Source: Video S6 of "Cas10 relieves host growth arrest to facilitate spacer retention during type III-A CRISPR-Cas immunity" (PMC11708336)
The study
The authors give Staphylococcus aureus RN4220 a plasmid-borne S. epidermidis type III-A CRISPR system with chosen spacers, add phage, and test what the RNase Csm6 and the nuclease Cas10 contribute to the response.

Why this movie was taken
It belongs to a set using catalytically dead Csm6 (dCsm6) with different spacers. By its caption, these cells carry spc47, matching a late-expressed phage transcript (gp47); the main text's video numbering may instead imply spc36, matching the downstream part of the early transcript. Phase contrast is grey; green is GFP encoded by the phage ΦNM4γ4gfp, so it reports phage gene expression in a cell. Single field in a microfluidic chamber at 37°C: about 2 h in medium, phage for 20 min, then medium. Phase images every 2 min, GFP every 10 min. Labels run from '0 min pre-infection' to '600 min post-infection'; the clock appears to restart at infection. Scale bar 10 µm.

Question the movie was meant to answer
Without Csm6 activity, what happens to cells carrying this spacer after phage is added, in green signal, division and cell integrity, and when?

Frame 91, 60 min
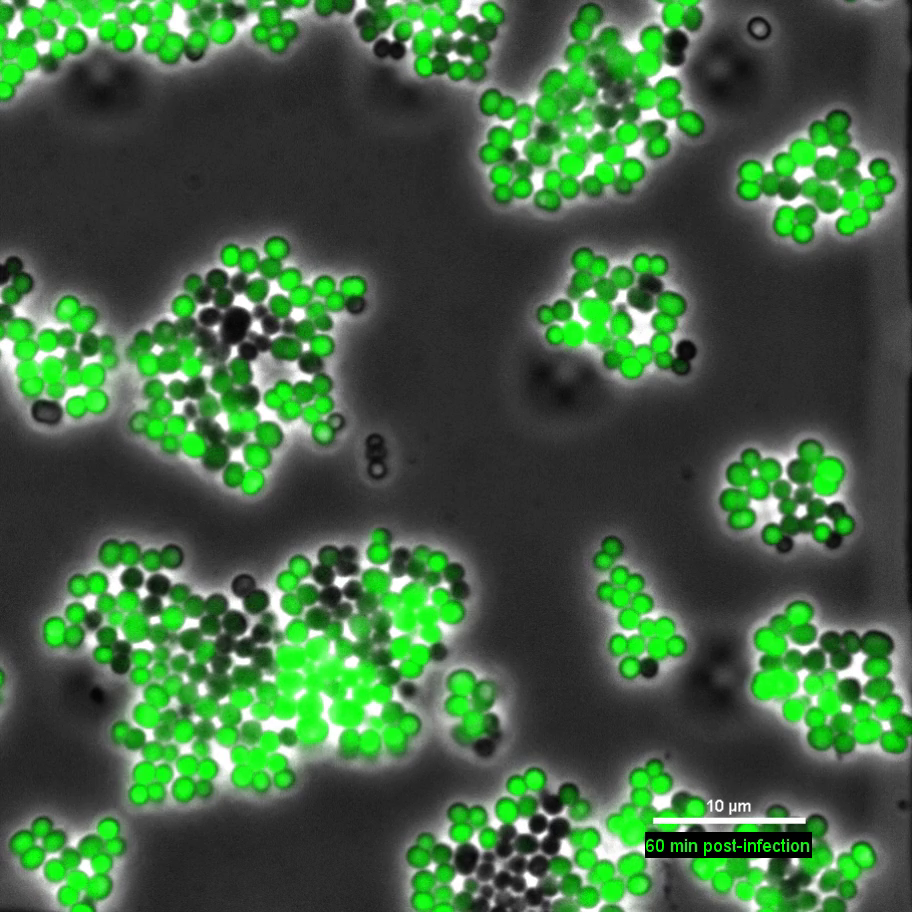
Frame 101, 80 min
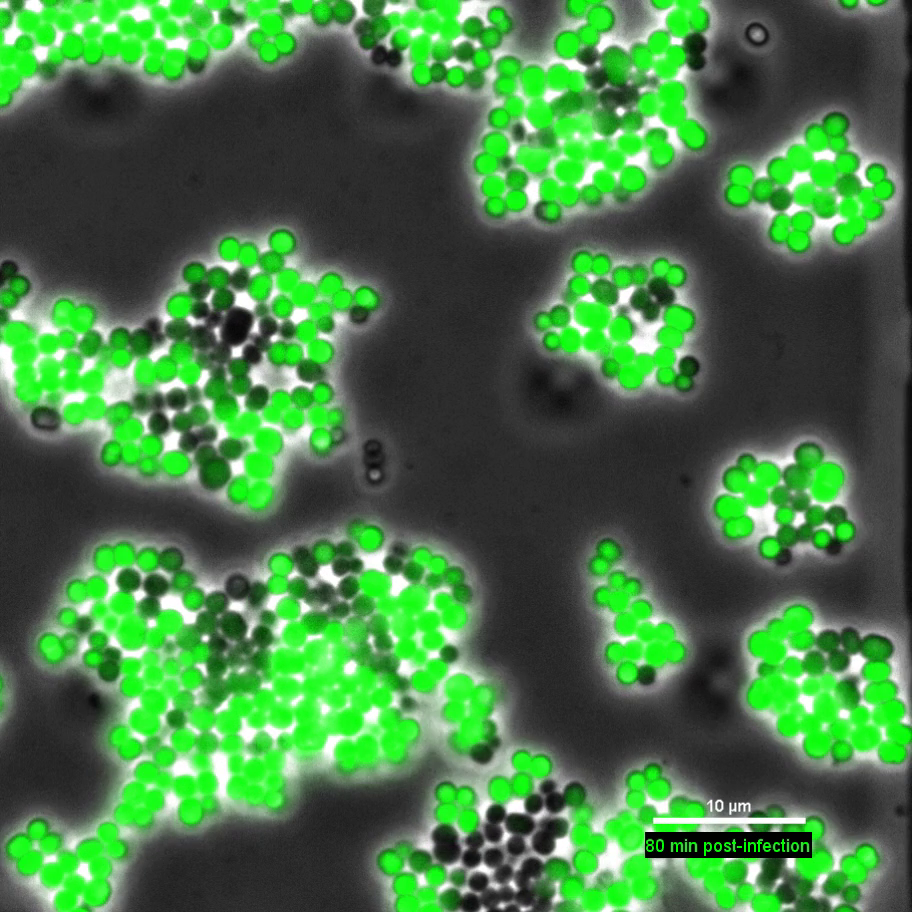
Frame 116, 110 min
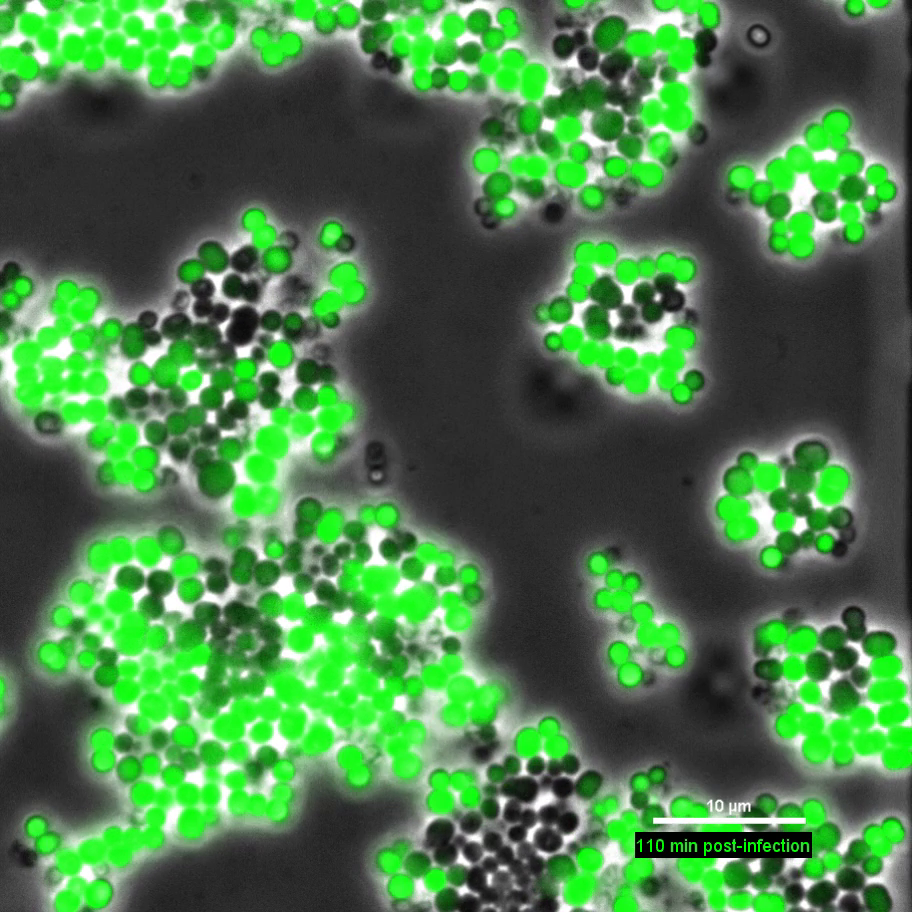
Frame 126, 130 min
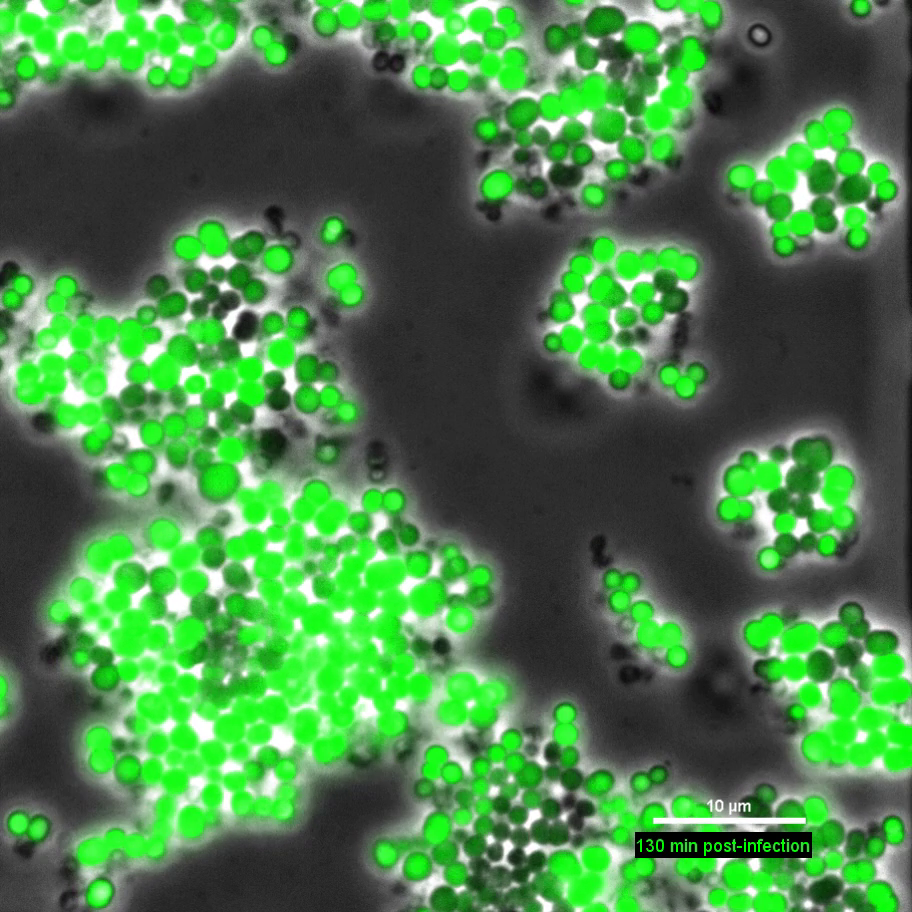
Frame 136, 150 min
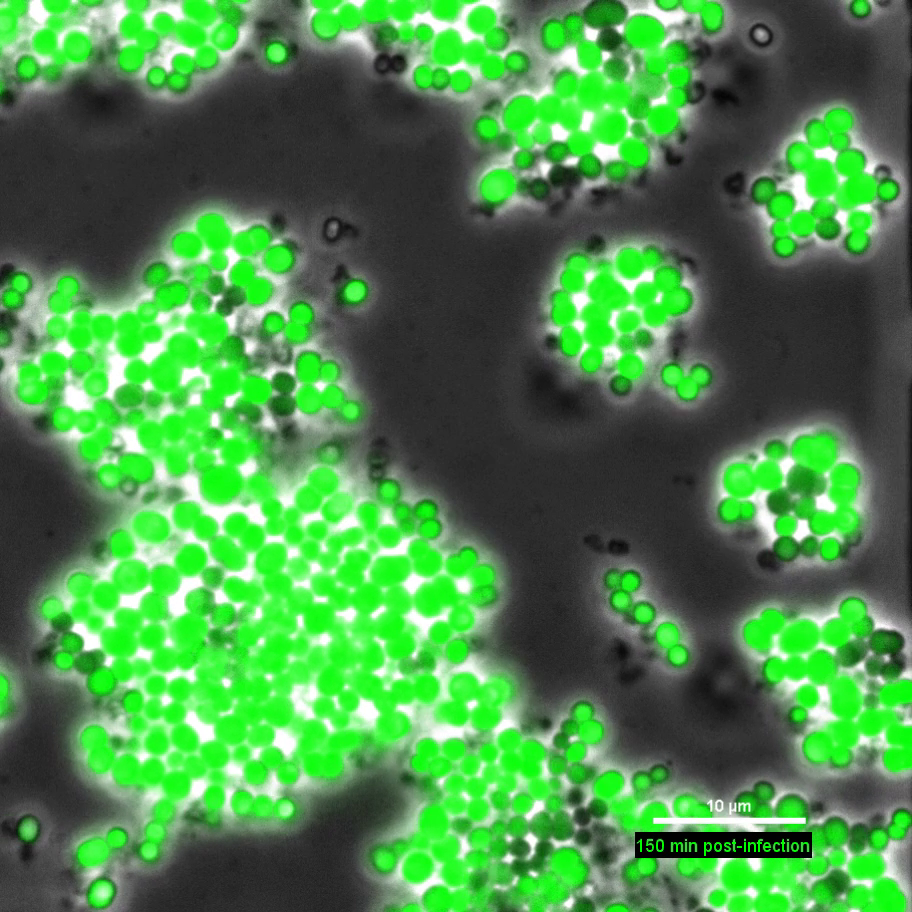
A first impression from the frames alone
GFP-poor cells reappear inside clusters that were almost wholly GFP-positive, then turn GFP-positive again. Frames: at 80-84 min the central and lower-right clusters look almost entirely GFP-positive. At 106-110 min both contain obvious groups of small, phase-dark, GFP-poor cells, and the upper and large clusters show more of them. By 130-146 min nearly all are bright again. Notes 7-8 treated this as neighbour glow plus a second wave. Inference: some first-round cells may have cut the phage DNA, diluted their GFP by dividing, and then been reinfected by newly lysed neighbours. If so, Cas10 without Csm6 can win in some cells once, and the population fails at the second exposure rather than the first. The alternatives are hidden dark cells becoming visible as saturated neighbours die or move, and a change in display scaling.

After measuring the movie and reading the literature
Some dim infected cells stall, then brighten
In one movie of phage-infected bacteria, almost all of the 'returning' dark cells that could be traced back ten minutes had already been dark (70 of 74), while 18 of 37 tracked dimly green cells stayed level or faded for half an hour and then brightened, at about the time when many dark cells first turned green.

Three tests needed for the strongest reading are missing: blocking phage after adsorption, relating each second rise to nearby lysis, and measuring phage DNA per cell. Reinfection and Cas10 clearance are therefore untested.

The first reader saw dark cells return inside wholly green clusters and suggested clearance, dilution by division and reinfection. The clusters were never wholly green: dark objects number 89/503 at 80 min, 110/499 at 100 and 61/437 at 140, and the largest cluster shows no rise. Traced back ten minutes, dark objects at 110 min were 70 dark, 3 intermediate, 1 bright and 33 unlinked. At 120 min, 7 came from bright objects. Abrupt losses in bright cells mostly look like lysis, overlap or swaps; one clear event uncovers three small dark objects that later turn green. So bright cells diluting to darkness is not the main source among linkable cells, but longer ancestry is mostly unresolved.

A narrower form of the idea has some support. Unsaturated cells' median 10-min GFP ratio falls to 1.00-1.01 at 90-100 min and returns to 1.3-1.45 at 110-130. Of 37 dim cells tracked to 140 min, 18 were level or fading over 80-110 min and then rose more than 1.5-fold. In the 20 level or fading cells, total signal changed only 1.09-fold while they grew; these were chosen for flatness, and unselected totals rose 1.24- to 1.43-fold. Expression slowed rather than provably stopped. Neighbour glow contributes (r 0.4-0.6), although some cells fade beside saturated neighbours. Gain drift is unlikely, since in one interval some cells fell and most rose.

The late rise overlaps with first green in dark cells: 22 of 30 dark at 100 min crossed threshold at 110-140, though only 8 of 23 dark at 80 min did. It follows visible lysis, so a second round of phage is plausible; relapse or slow infection remains open.

There is no replicate. Elsewhere the same pattern was 0/2, 1/7, 0/0 and 0/1 in the matching band, but 5/37 among dimmer cells in S2, where Csm6 is active. Specificity to dCsm6 is not shown.

Fig. 2D suggests that this movie is spc36, with swapped captions. The paper and its preprint report the less drastic CFU loss and possible Cas10 interference; neither passage set, nor Figs 2 and S2, describes the plateau or late rise. What remains new is that single-cell course in a minority of dim cells, a modest finding.

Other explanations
A. Uncovering and neighbour glow alone, about 20%. For: dim-cell change correlates with neighbour change, r 0.62, 0.43, 0.47, 0.37 at 90-120 min; fallers' neighbours lost a median 8-28%; cells of the 45-100 band that fell >=20% had total 0.77, not 1.0 (n=3), as loss of glow would give. Against: r is -0.11 at 80 min, and in the right-hand small cluster cells fade while touching neighbours stay saturated; cells later reach saturation themselves.
B. Relapse of the first infection without reinfection, about 35-40% for the dim subset. It explains the data as well except for the coincidence with dark cells.
C. Normal gfp promoter shutoff, or slow or delayed first infection. Not excluded; saturation hides the comparison. The unselected totals that kept rising slowly favour a slow infection over a full halt.
D. Gain or exposure change, <3%.
E. First reader's full version: bright cells clear phage, divide to darkness, are reinfected; <5% as the main source. Only 1 of 74 linkable dark objects at 110 min was bright 10 min before. But 40-min back-links are scarce (36 of 107), and division was judged by eye in only nine dim tracks, some overlapping.

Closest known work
Nearest and opened: PMC11708336 (source, passages read) and its preprint PMC10888962 (passages read). Same: dcsm6 spc36 shows partial interference by CFU, then lysis. Left as new: in single cells, a level-then-rising GFP course in 18 of 37 tracked dim cells, and its timing with late lighting of dark cells. Not opened, only abstract openings seen: PMC10561596 (single-cell CRISPR clearance variability in E. coli; a different invader and species), PMC9715693 (model of immune timing), PMC11409504 (reporter-phage lysis in Pseudomonas, no CRISPR). Only three searches were made, so absence of a closer paper is weak evidence.

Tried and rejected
First segmentation failed and was replaced. Gain change tested and rejected. Neighbour glow tested: contributes, not fully removed. The >=20% fall test found only 3/20 and 6/23 cells, so a true fall is a minority. Total signal was near constant in those 6 (1.02) but not in the 3 (0.77). Unselected totals kept rising (1.24 and 1.43), against a complete halt. The strict dark class of a check (17 objects, no growth, 3 ever lit) seems to be background or dead objects and was not used, but it also does not support a second wave. Main-movie 10-45 band: 0/8 with the pattern. Some of the 21 automatic dip-and-rise tracks are identity swaps, e.g. (325,622) and (170,825). Not done: lysis-distance test, full lineages, background-subtracted integrals.

